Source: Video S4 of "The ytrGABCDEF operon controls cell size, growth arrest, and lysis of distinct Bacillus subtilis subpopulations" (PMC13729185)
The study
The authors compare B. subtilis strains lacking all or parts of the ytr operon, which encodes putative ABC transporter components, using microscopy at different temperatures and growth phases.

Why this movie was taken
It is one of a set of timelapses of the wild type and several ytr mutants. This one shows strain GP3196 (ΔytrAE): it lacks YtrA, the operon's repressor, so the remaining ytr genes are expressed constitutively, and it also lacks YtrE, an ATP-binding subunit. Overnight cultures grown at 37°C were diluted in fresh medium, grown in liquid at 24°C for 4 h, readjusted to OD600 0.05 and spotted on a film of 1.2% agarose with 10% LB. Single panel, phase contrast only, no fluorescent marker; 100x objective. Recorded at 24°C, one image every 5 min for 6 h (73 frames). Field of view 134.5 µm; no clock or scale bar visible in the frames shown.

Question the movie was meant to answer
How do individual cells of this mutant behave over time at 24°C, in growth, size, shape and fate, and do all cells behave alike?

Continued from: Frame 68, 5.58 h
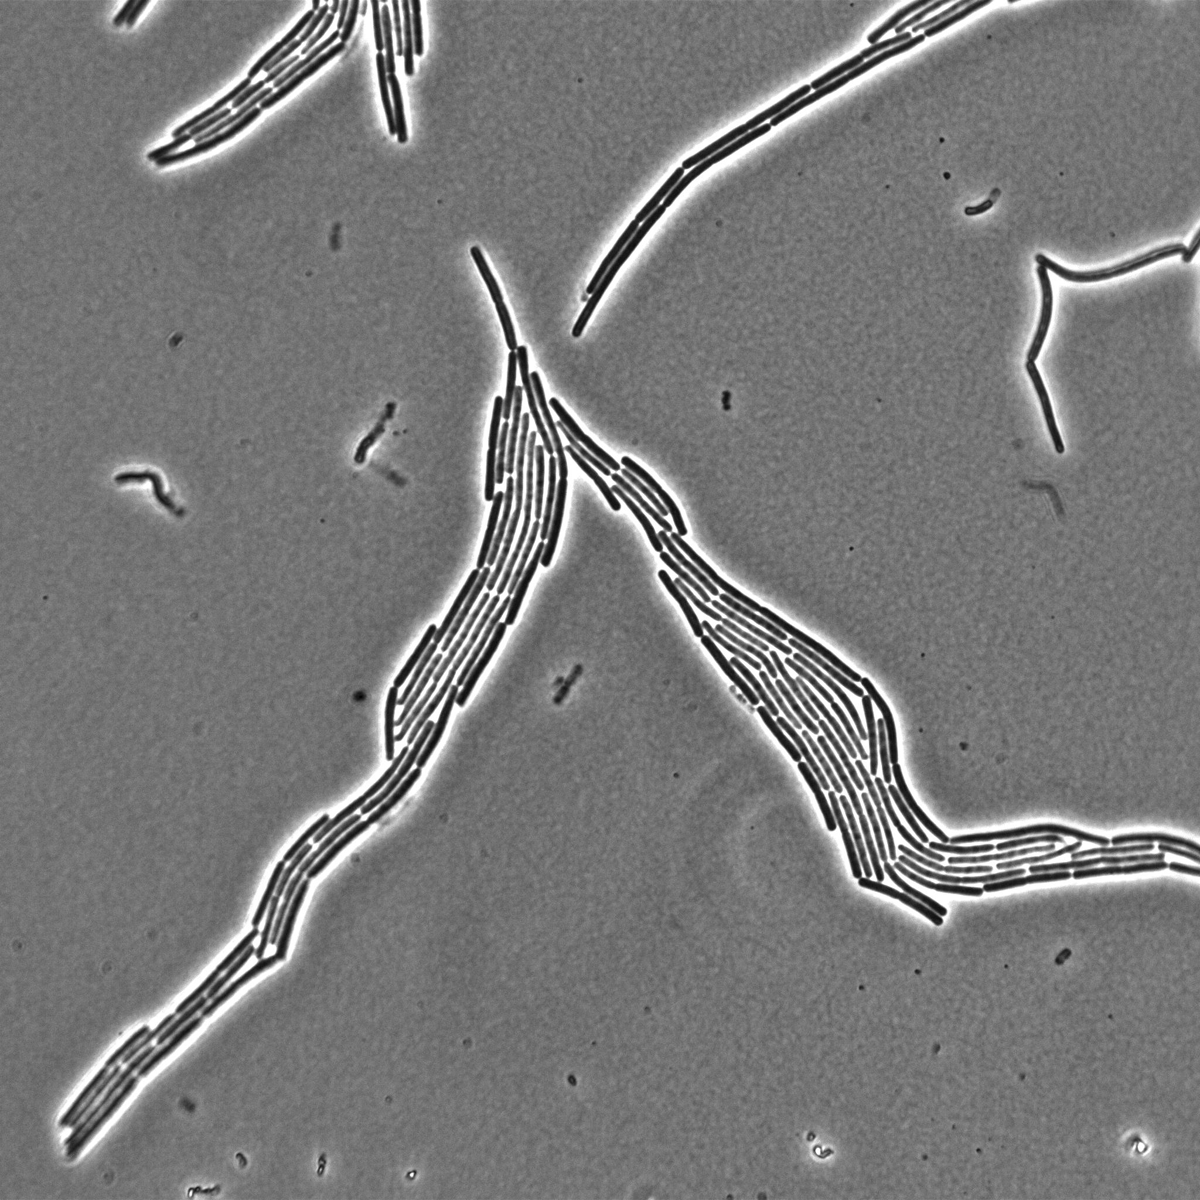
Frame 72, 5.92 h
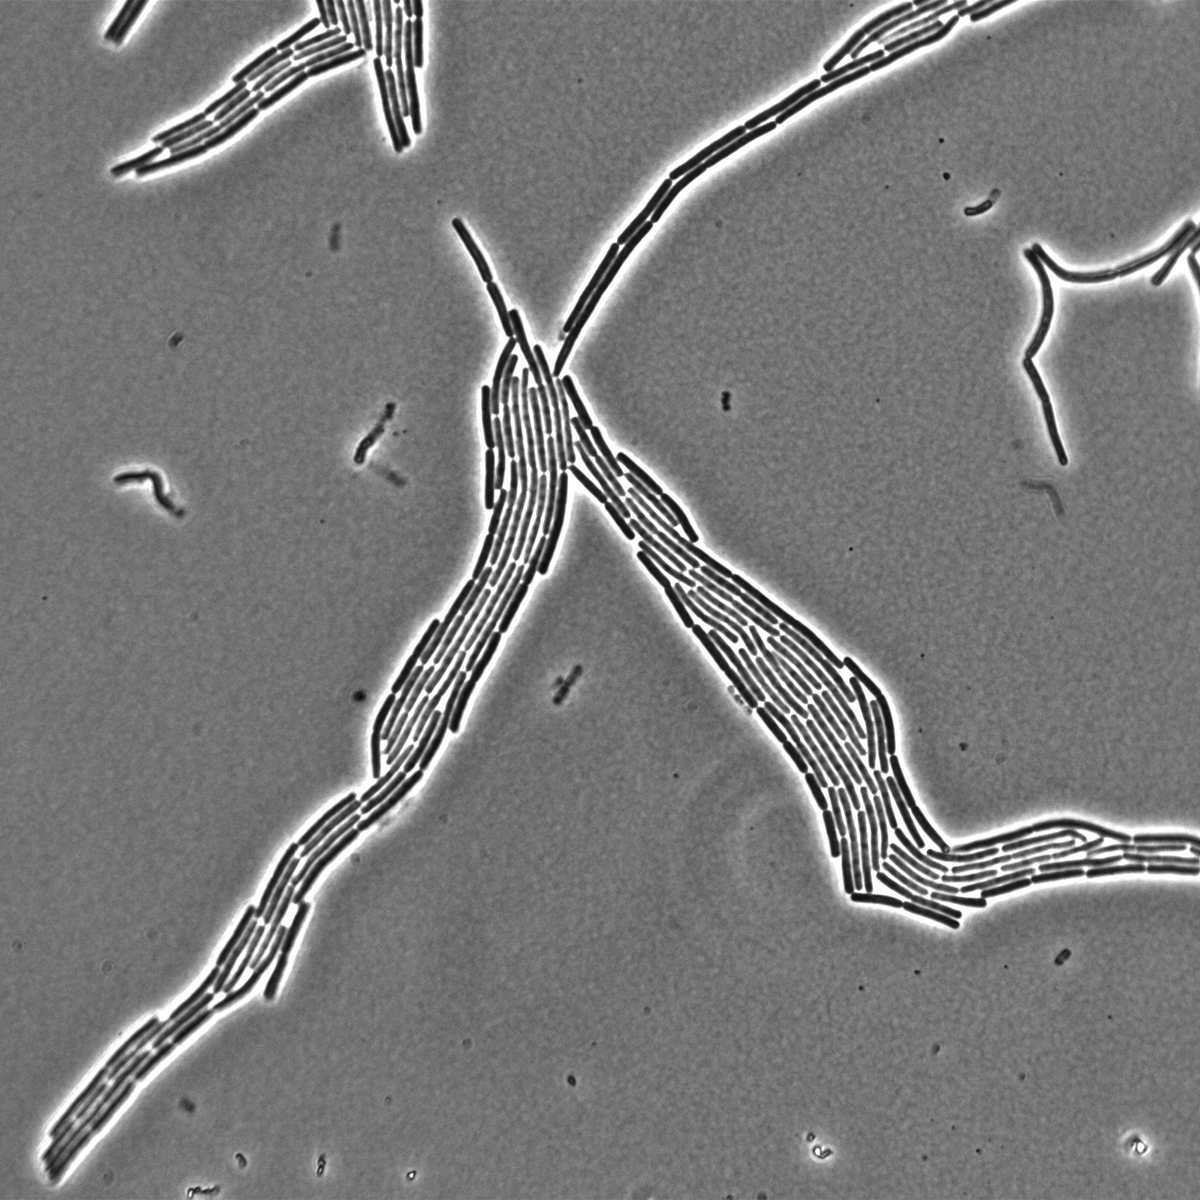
Three growing lineages now press on one another, and their cells keep dividing as the septal joints between them part under load. The pair of files from above advances about 5 µm and meets the top of the left-hand lineage by about 5.83 h. The touching cells stay dark and rod-shaped, so contact brings no visible lysis.

In the left-hand lineage, the sharply kinked lower joint gives way by 5.67 h. One freed cell swings outward and others slide past the break, as expected if bending strain completes septal-wall splitting begun by autolysins. The projecting upper cell now shows a joint, dividing it into parts of about 8 and 5.5 µm.

In the right-edge chain, the end segment reaches about 12 µm and a new joint divides it into parts of about 5 and 7 µm; the long bowed segment shows one too. At the corner, the two freed poles now lie side by side, and near the edge another joint has opened and its cells cross.

The pinched body stays arrested, while the bent body's dark half approaches 9 µm. Nearly 6 h in, fates fall into four groups: sustained growth, slow late growth, arrest and lysis. Without the wild type, this movie cannot assign them to the mutation.

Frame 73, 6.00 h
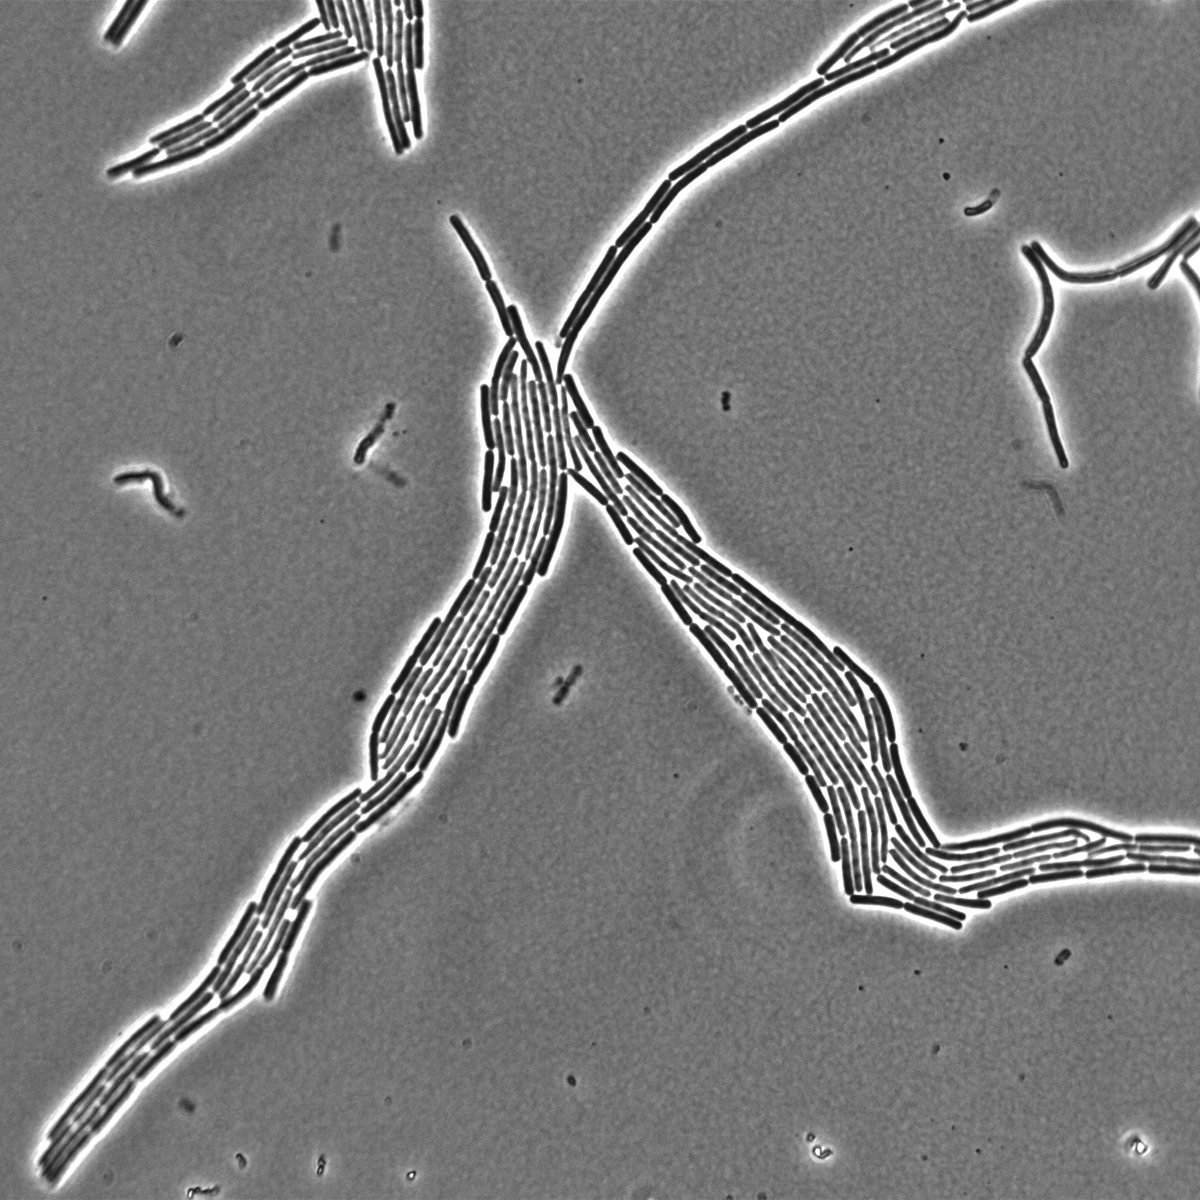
The growing lineages are still elongating at the end of the movie, and in these 5 minutes the new length goes mainly into sliding along septal joints that have already parted. At the bulge of the right-hand bundle, an outer file moves its free pole about 1.5 µm past the neighbouring cells. On the opposite flank, the gap between two successive cells narrows as they are pushed together, so compression probably continues there. The leading cell of the files from above curves slightly against the left-hand lineage, as an elastic rod would when growth drives it into an obstacle.

Free ends advance by less than 1 µm, and at the right-edge corner the two parted poles still lie side by side. No growing cell fades, swells or loses its rod shape. The pinched body remains arrested, while the bent body ends with a smooth dark half of about 9 µm, roughly twice its starting length, beside a small remnant of its partner. Failure of some cells therefore coexists with about 6 h of sustained growth in others and slow recovery in one, with no sign that contact or crowding has stopped growth.

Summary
*B. subtilis* rods lengthen as turgor stretches side walls under synthesis; septa divide them, and autolysins split the septal walls. Chain or bundle form depends on how these steps keep pace. At 0 h, two doublets and several arrested or misshapen bodies shared the field. One sister of the left doublet and both of the right grew, at first with a doubling time above 1 h, then about 50-55 min by 2.25 h, at steady width. Four non-growing cells failed, probably by lysis: one of a pair of short bodies by 1.00 h, the left doublet's other sister from 1.83 h, a single rod by 3.25 h, and half of the pinched body by 3.42 h. The dark half of the bent body, static at first, grew slowly from about 3 h and reached about 9 µm. The left lineage stayed one chain until it folded at about 3.00 h, then broke at bent joints; the right began separating by 1.67 h. Sliding then turned both into bundles. The main lineages met by 5.50 h and the files from above joined them by 5.83 h, with growth continuing to 6.00 h.

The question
The movie answers this partly. Cells do not behave alike. The 0.00 and 2.25 h frames show that sisters can differ: one founds a lineage while the other stays near 6 µm and becomes a ghost. The 4.25, 5.33 and 6.00 h frames show growing cells keeping rod shape and even width while dividing, with no visible lysis, beside a pinched body that never grows and a bent one that recovers slowly, so arrest is not always final. Cell length varies because septation or its visibility varies. In the wild-type movie of the same set, the dark rods seen at the start all lengthen by 2.25 h, which fits a strain effect and the reported small, non-growing, lysis-prone cells of partial-operon strains (PMC13729164). But the ΔytrA movie also contains arrested cells and one that fades, each strain is seen here in a single field, few founders are visible, and phase contrast cannot prove death. The arrested bodies also predate the recording, so an effect specific to losing YtrE is not shown.

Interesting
1. Two of the four failing cells touched growing cells beforehand; the short body and the pinched half did not, so contact is not required. It might still hasten lysis of weakened cells, but chance or earlier damage is equally possible (low confidence). Propidium iodide and membrane-potential dyes, with touched and isolated arrested cells compared in mutant and wild type, would test this.

2. A cell from above reached about 28 µm with only faint notches, and about 32 µm when its joint was clear at 4.42 h, while the left lineage had 6-11 µm segments at 3.00 h. Either septation was delayed or straight septa were hard to see (moderate confidence in the variation, low in its cause). Membrane dye with FtsZ-GFP would distinguish these.

3. Joints often part where chains bend, yet the right-edge corner hinged for about half an hour before its poles slid apart by 5.58 h. Strain may finish separation only once autolysins have thinned the septal wall (moderate confidence). Autolysin mutants such as ΔlytF, and chains bent in microfluidic channels, would separate enzymatic from mechanical control.

